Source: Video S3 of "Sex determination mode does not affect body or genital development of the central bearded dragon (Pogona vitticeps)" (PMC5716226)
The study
The authors incubate eggs from normal (ZW) and sex-reversed (ZZ) mothers at 28 °C or at the sex-reversing 36 °C, and build an embryonic staging table to compare body and genital development.

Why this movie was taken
It is one of three short clips of live early embryos that accompany the staging table. It shows one embryo the authors assigned to stage 3 (named "hindlimb bud"), 3 days after laying, incubated at 36 °C. The stage 2-4 embryos added for this part of the series came from a single ZZ mother and were viewed under a Leica Wild MZ8 dissection microscope before fixation; this embryo is probably one of them. Single panel, ordinary light and natural colour; no stain or fluorescent marker is mentioned. The picture seems to be recorded off a monitor (grey borders, screen texture), so small shifts of the whole frame may come from the camera. No clock or scale bar is visible; frame interval and playback speed are not stated.

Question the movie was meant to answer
What does a live embryo look like at this stage, and does any part of it move?

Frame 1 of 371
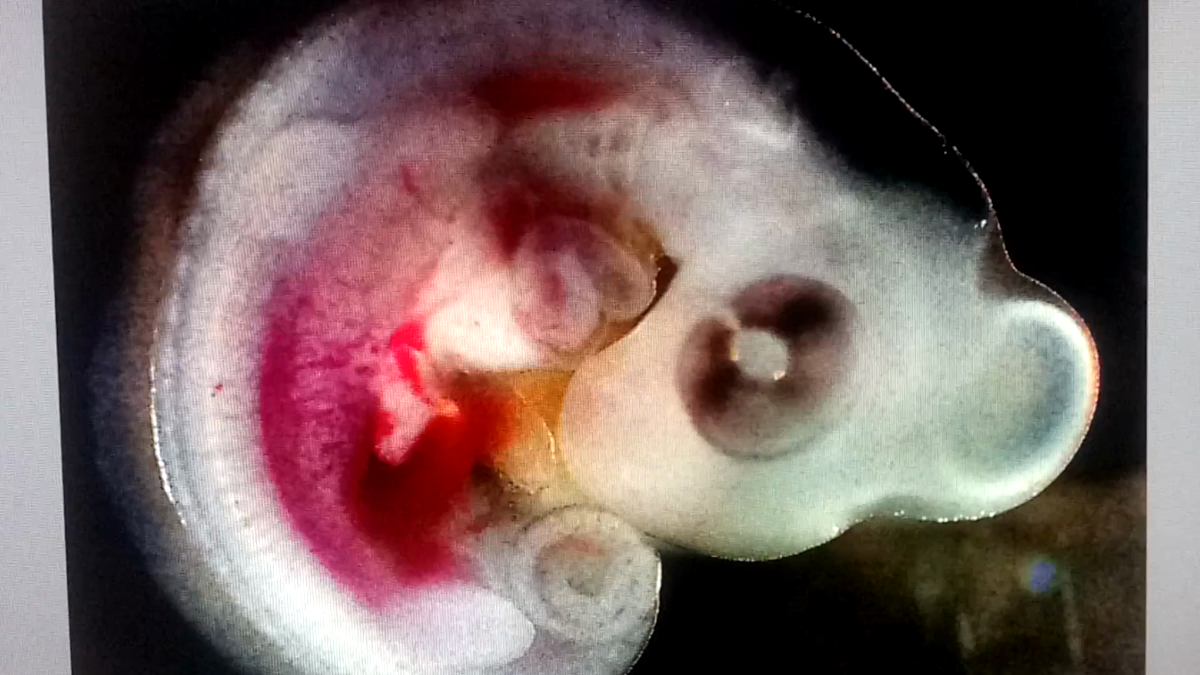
This is a bearded dragon embryo three days after laying. It is already well into organ formation, because in dragons much early development happens before the egg is laid. The neural tube has swollen into brain vesicles: the midbrain bulges as a thin-walled, fluid-filled dome, and behind it a transparent roof stretches over what is probably the hindbrain's fourth ventricle. The eye cup is laying down pigment around a pale lens. Segmented somites line the curved back, the tail is coiled, and a smooth paddle of limb-bud mesenchyme near the tail base fits the stage name, "hindlimb bud".

The looped heart lies between the pharyngeal region and the belly as translucent, rounded chambers. Normally its muscle beats from early on, driving blood through the body and the yolk-sac and allantoic vessels for gas exchange and nutrition. Haemoglobin marks blood along the trunk and near the umbilical region, where some may have pooled or leaked during dissection.

If its mother was ZZ, this embryo is ZZ too, and 36 °C would be steering it toward female development, though nothing here reveals its sex. The movie asks which parts move; the heart is the likeliest candidate, but one frame cannot show beating or flow.

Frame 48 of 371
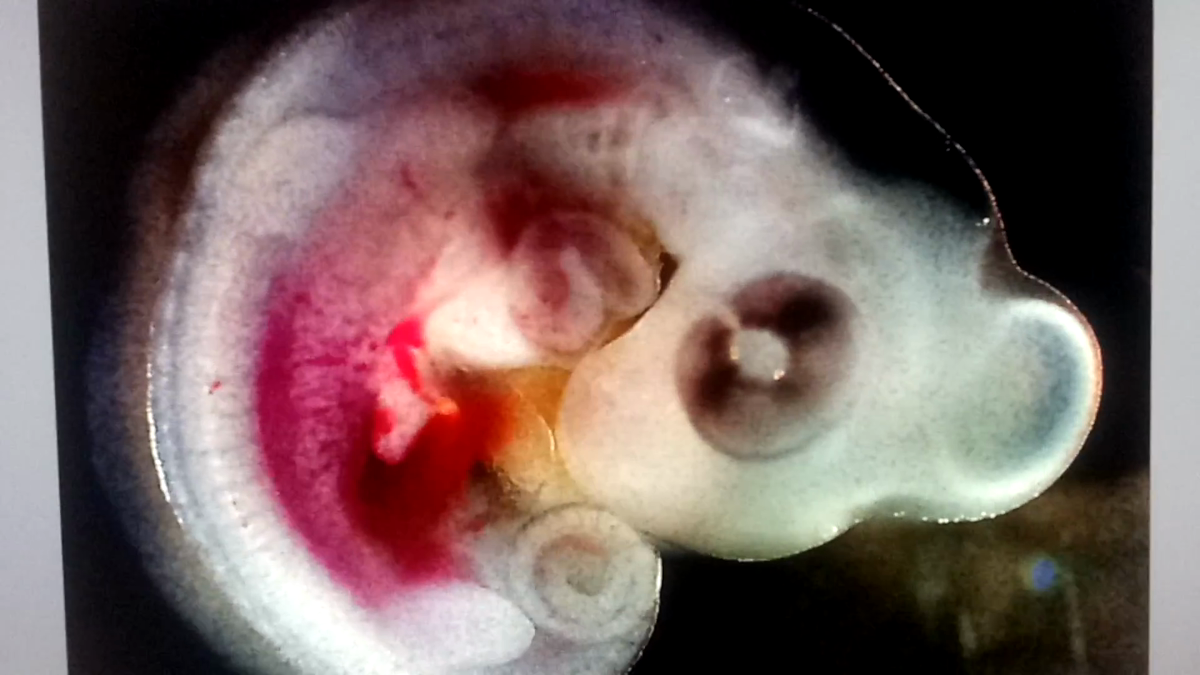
The heart is working, and this interval shows it filling. The lobe toward the belly, probably the ventricle, takes on blood steadily from the first view to this one, so haemoglobin shows more strongly through its thin wall. Upstream, the deep, blood-rich chamber dorsal to it, probably the atrium, turns pale for about ten frames near frame 42 and then darkens again, as a brief contraction pushing blood onward would look. Only part of the cycle is visible, because the ventricle has not yet contracted, so there is no rate to give. The camera refocuses between about frames 30 and 50, but a focus change would not pale one chamber while its neighbour darkens.

The rest of the embryo stays still. The somites, the rounded forelimb bud at the shoulder and the coiled tail shift only with the whole picture, and a small blood spot on the flank keeps its place among the somites, so it is not moving along a vessel. In other vertebrate embryos, heart muscle paces itself before nerves drive body muscle, which would fit a working heart in a quiet trunk.

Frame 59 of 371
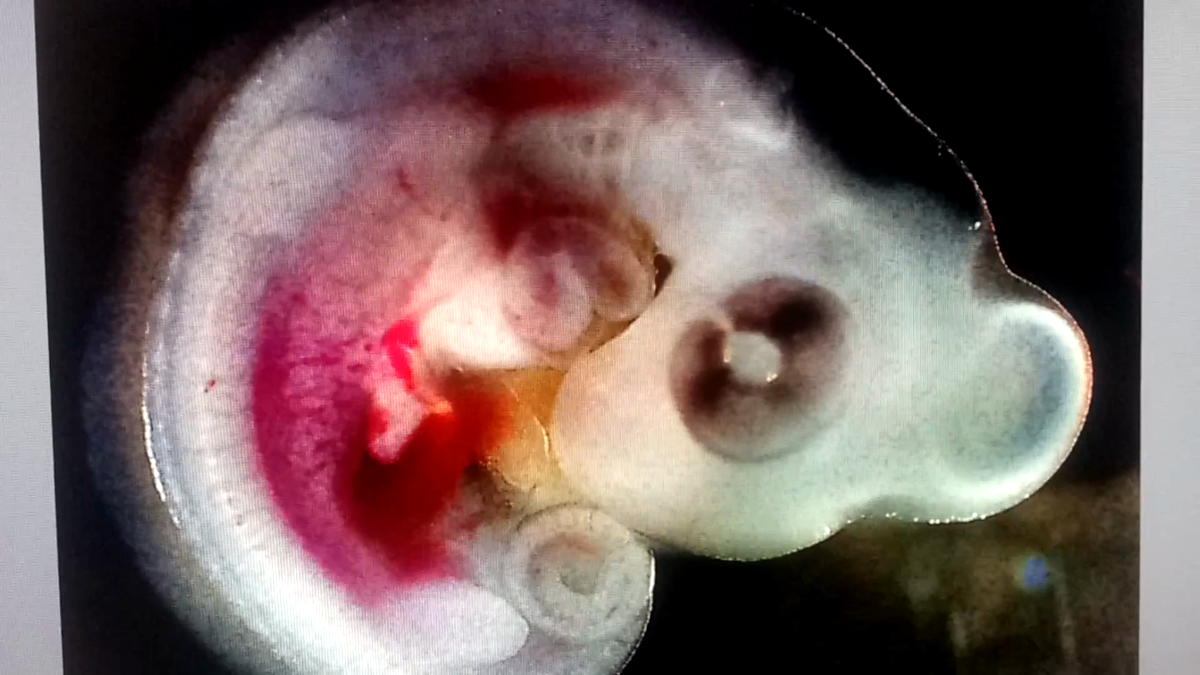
The ventricle has just contracted. At about frame 53 the lobe toward the belly pales within roughly six frames, and in the same moment the lobe beside the jaw darkens with blood and its outer wall bulges toward the jaw. Blood leaving one lobe as the other fills shows the direction of flow: the belly-side lobe is probably the ventricle, and the jaw-side lobe the outflow tract that leads to the arch arteries. The contraction comes about eleven frames after the inflow chamber paled, the order expected of atrium then ventricle. In lizards and other ectotherms, slowly conducting muscle of the atrioventricular canal provides such a delay (PMC3439475).

The midbrain dome, the membrane over the hindbrain, the limb buds and the tail coil move only with the whole picture, so neither brain pulsation nor body-muscle twitching is visible. The blood near the umbilical region also keeps its outline, consistent with pooled or leaked blood, though flow inside it could go unseen.

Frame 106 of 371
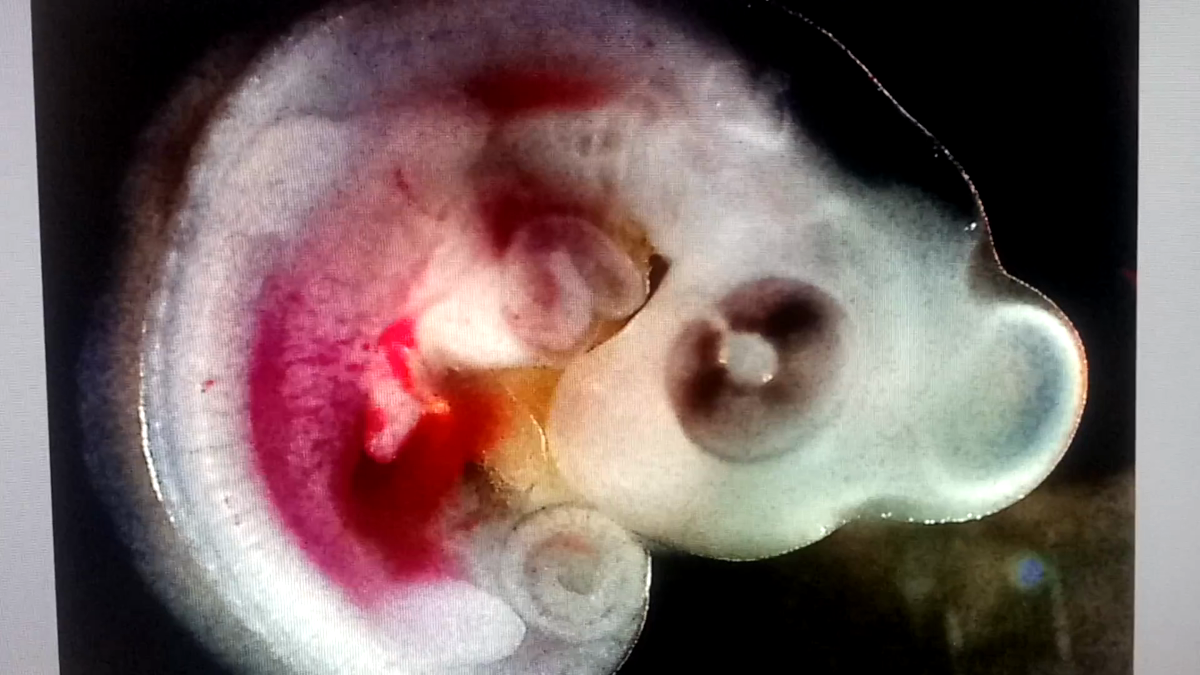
The heart empties its outflow tract and begins to refill. The lobe beside the jaw loses its blood by about frame 65 and its outer wall draws in until about frame 80, as an outflow tract squeezing blood onward would do. The ventricle meanwhile stays pale, so it is probably still contracted. Near frame 88 the atrium pales for about ten frames, as it did before the last ventricular contraction, but this time no contraction follows. Instead the ventricle starts to darken at about frame 92, so it is relaxing and taking in blood, and by now it is partly full. The atrial beat probably reached a ventricle not yet able to respond.

The pale curved band between the two lobes stays in place throughout. It may be the fold between ventricle and outflow tract, which is present early in other squamate embryos (PMC3673951).

The midbrain dome and the membrane behind it keep their contours through the small shifts of the whole picture. The beat therefore does not visibly pulse the brain fluid, and the limb buds and tail show no twitch.

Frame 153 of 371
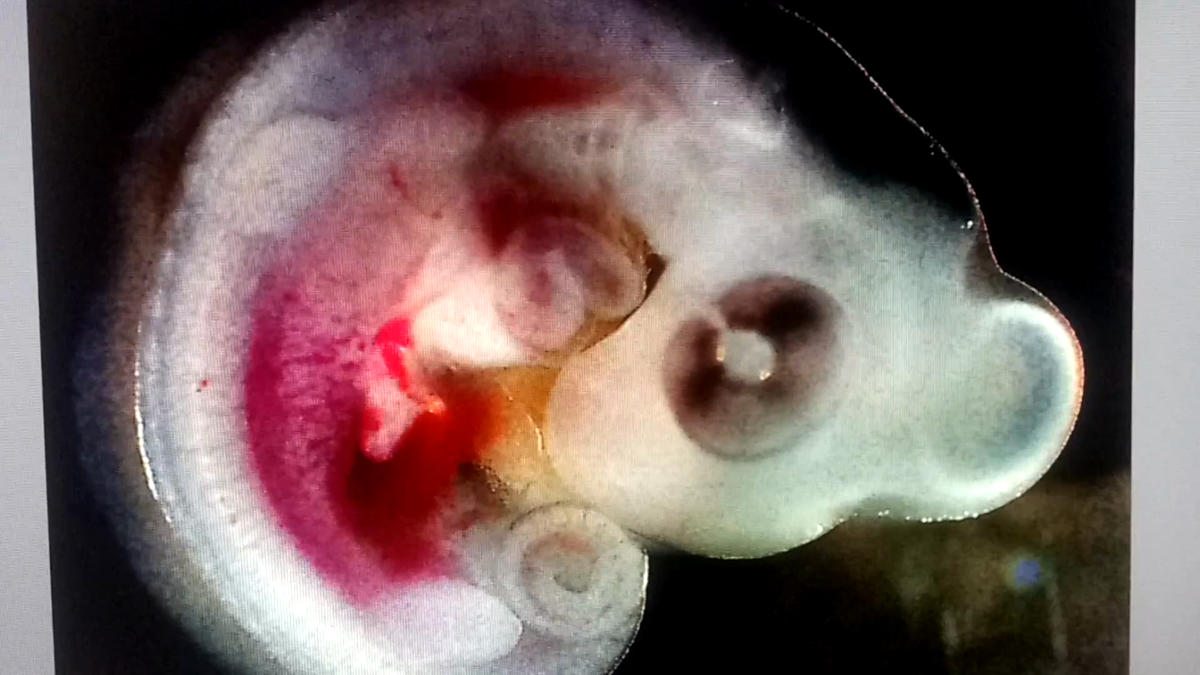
The heart completes a full cycle in this interval. The ventricle keeps filling until about frame 143, the atrium pales briefly near frame 132, and about twelve frames later the ventricle contracts: it pales abruptly while the lobe beside the jaw darkens with ejected blood. That lobe is already clearing in this view. The same sequence of atrium, ventricle and outflow tract occurred one cycle earlier, and the two ventricular contractions are about 91 frames apart, so the beat is regular enough to count in frames, although the unknown frame interval hides the rate per minute.

The midbrain holds its domed shape, and its bright rim, probably the neuroepithelial wall seen edge-on, keeps the same curve and thickness as the picture drifts. In chick embryos, fluid pressure helps enlarge the brain over hours, so a steady contour here would not rule out such growth. The tail coil and limb buds also hold their form, and the flank blood spot stays among the same somites, so there is still no sign of body-muscle twitching.

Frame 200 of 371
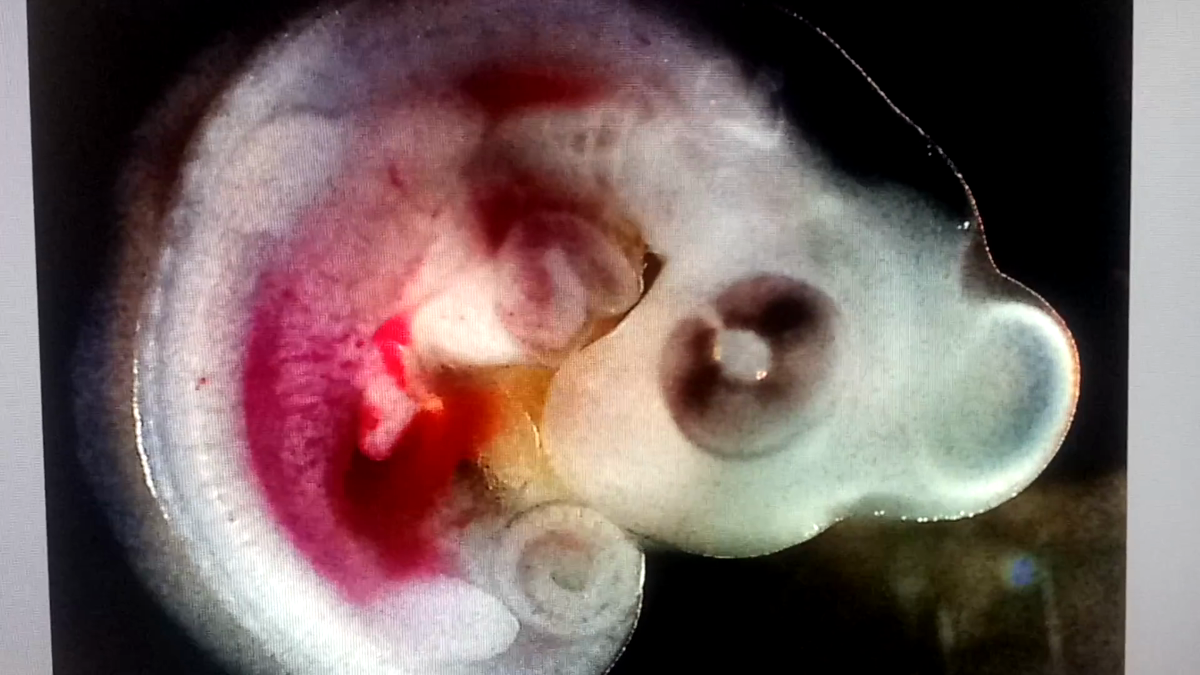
The outflow tract has emptied and the ventricle is refilling. After the contraction the lobe beside the jaw clears and its wall draws in until about frame 170, while the ventricle stays pale. The atrium then pales near frame 177, again with no ventricular contraction behind it, and the ventricle starts to darken with blood at about frame 181. Atrial beats now number four, about 45 frames apart, against two ventricular contractions 91 frames apart. The simplest reading is that only every second atrial beat drives the ventricle, the other arriving while the ventricle is still contracted. Passive drainage into a relaxing ventricle could also pale the atrium, but the pallor begins several frames before the ventricle darkens and resembles the other atrial beats.

In other vertebrates, pacemaker cells at the inflow end set this rhythm, and in reptile embryos heart rate rises with temperature (PMC3236780). An embryo taken from 36 °C to a microscope stage may therefore beat more slowly than it did in the egg, although its temperature here is unknown.

The midbrain, eye, limb buds and tail coil shift together with the whole picture and keep their shapes, so none of them moves on its own.

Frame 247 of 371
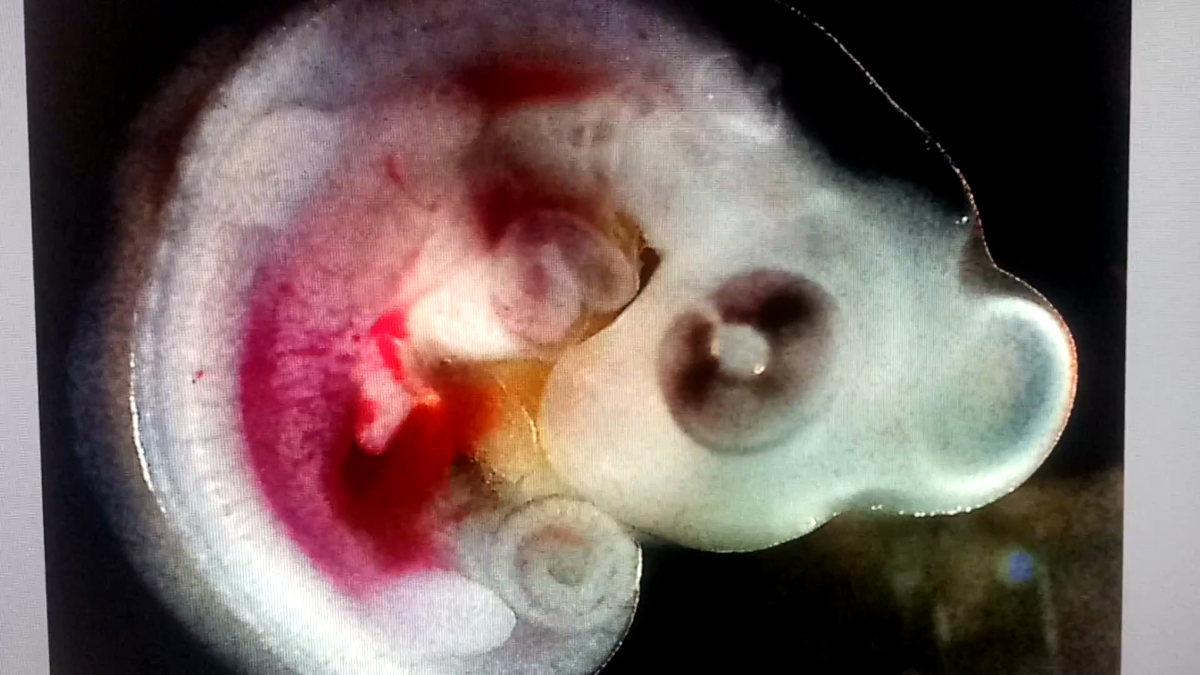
The heart goes through another full contraction. The ventricle fills further, the deep, blood-rich chamber dorsal to it pales for about ten frames near frame 222, and the ventricle contracts at about frame 233, pushing blood into the lobe beside the jaw, which darkens and bulges. By this view that lobe has cleared, so the heart again shows a pale ventricle beside a pale outflow tract, probably both squeezed down on little blood.

The dorsal chamber therefore behaves as an atrium rather than as pooled blood. It pales just ahead of the ventricle, and the tissue on its dorsal side darkens slightly as it does so. Some blood may be pushed back toward the veins, though a shift of the chamber wall would look similar. The interval from the last ventricular contraction is about 89 frames, close to the one before, so the slow rhythm is steady.

The midbrain wall keeps its curve and thickness as the whole picture drifts, and the limb buds and tail show no twitch.

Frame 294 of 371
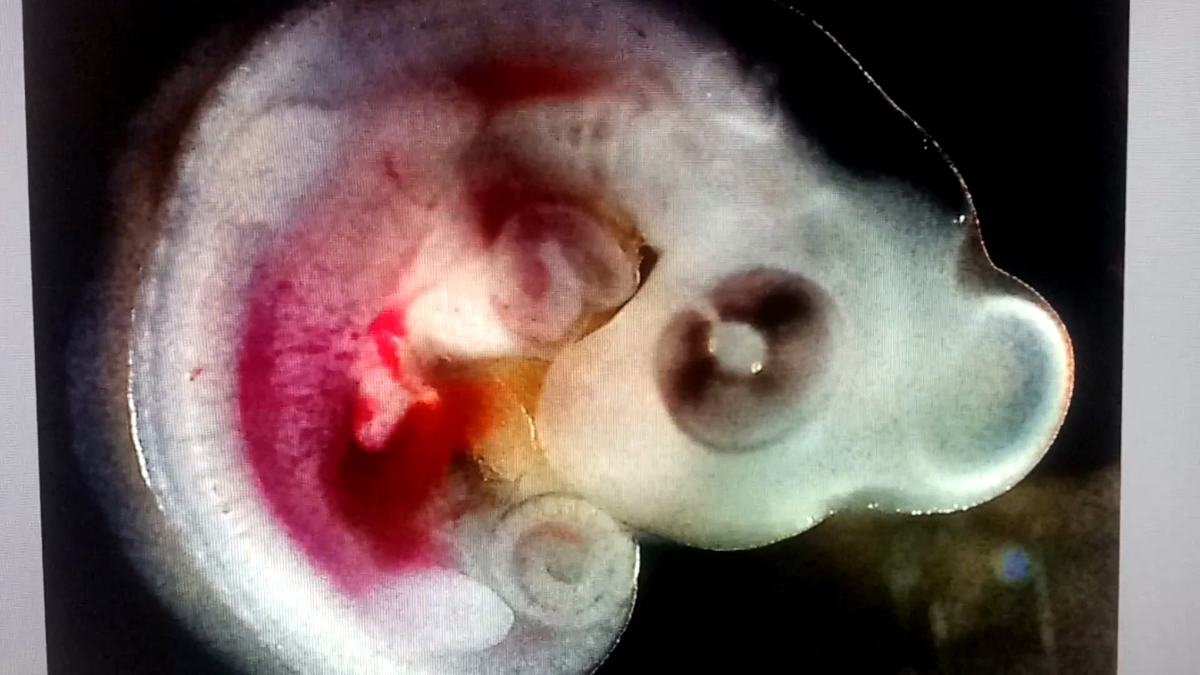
The heart passes through its relaxing and filling phase. The outflow tract draws in until about frame 260 and the atrium pales near frame 267. As on the earlier alternate beats, no ventricular contraction follows, and the ventricle begins to darken with blood about five frames later. The heart now looks rounder mainly because blood is returning to the ventricle. The pale band keeps its place beside the filling cavity, which fits a wall fold, or cardiac jelly, better than a passing stream of blood.

The blood-rich streak in the neck, above the pharyngeal region, is a vessel with moving blood, at least at its head end. That end is pale while the ventricle is contracted and darkens again as the ventricle refills, as it also did in the earlier cycles. An artery should fill just after ejection, so this timing points to a vein, perhaps a cardinal vein, draining toward the heart. It is the first sign beyond the heart that the beat moves blood.

The midbrain wall, eye, limb buds and tail coil shift only with the whole picture, so there is still no sign of body-muscle twitching.

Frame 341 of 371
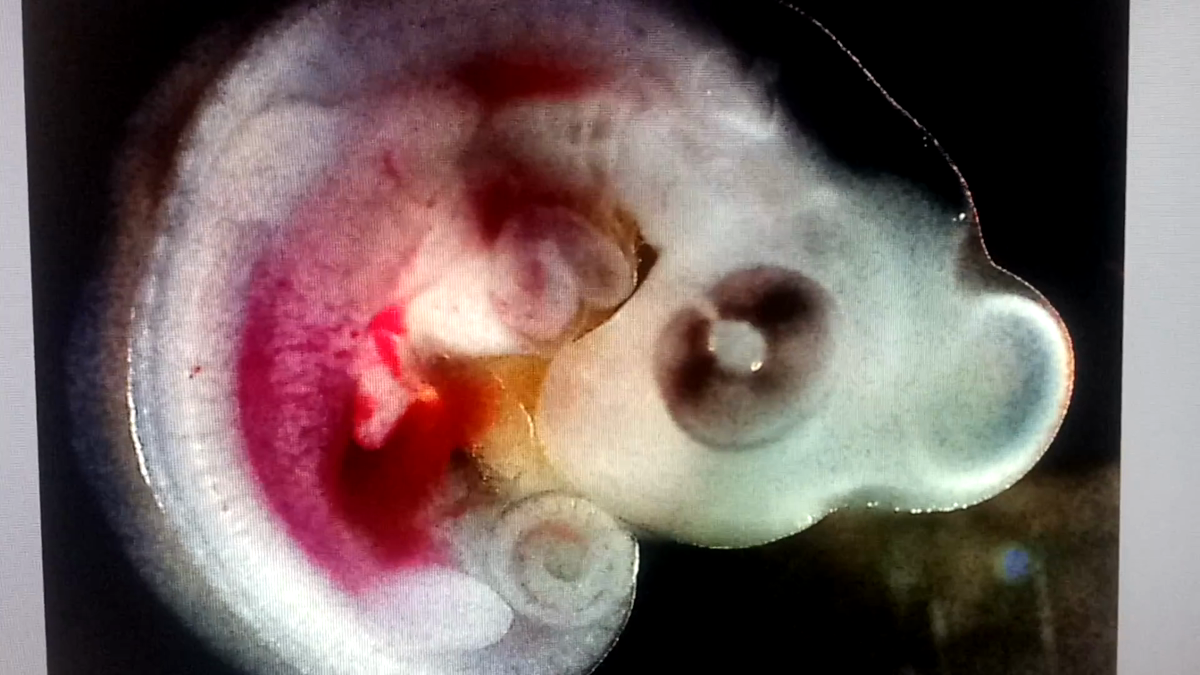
The heart beats once more in the same order. The ventricle fills until about frame 322, the atrium pales near frame 313, and about ten frames later the ventricle contracts. It pales abruptly as the lobe beside the jaw darkens with ejected blood and bulges, most strongly near frame 328. By this view that lobe has cleared, leaving both lobes pale with a crisp border between them. There is one swing in this interval, about 90 frames after the previous contraction, so four ventricular contractions are now evenly spaced.

A lobe's blood content and wall movement agree each time: the outflow tract is darkest when its wall is furthest out and clearest as the wall draws in. This supports reading the darker state as filled and the paler one as emptied, with thickened, contracted muscle possibly adding to the pallor.

The trunk, limb buds, tail coil and midbrain wall show no movement of their own. The head end of the neck vessel pales again after this contraction, as before, while the trunk and umbilical blood show no clear pulse.

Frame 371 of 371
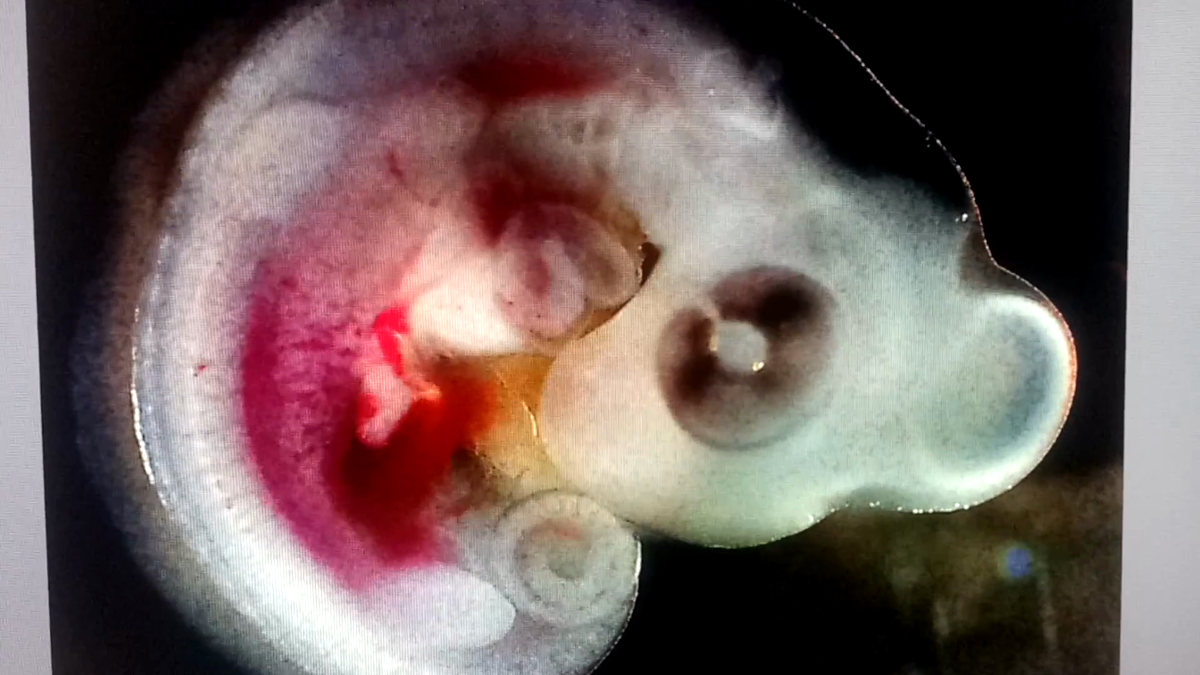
The heart is filling again as the movie ends. The outflow tract draws in until about frame 351, the atrium pales near frame 360, and with no ventricular contraction following, the ventricle begins to darken with blood from about frame 363. This is again the alternate atrial beat that meets a still contracted ventricle. Across the movie the atrium has beaten eight times at about 45 to 46 frame intervals and the ventricle four times at about 90, a steady two-to-one pattern.

The trunk moves only with the whole picture: the flank blood spot keeps its distance from the somites and from the blood-rich band beside them. That band carries fine cross-streaks, perhaps small vessels of the body wall or of the mesonephros, the embryonic kidney. Its steady pattern shows no pulse, though flow through vessels this fine could go unseen.

The heart and the neck vessel that pulses with it are therefore the only parts with visible activity of their own. The limb buds and tail show no twitch, consistent with a stage before obvious body movement, although a clip this short could miss occasional twitches.

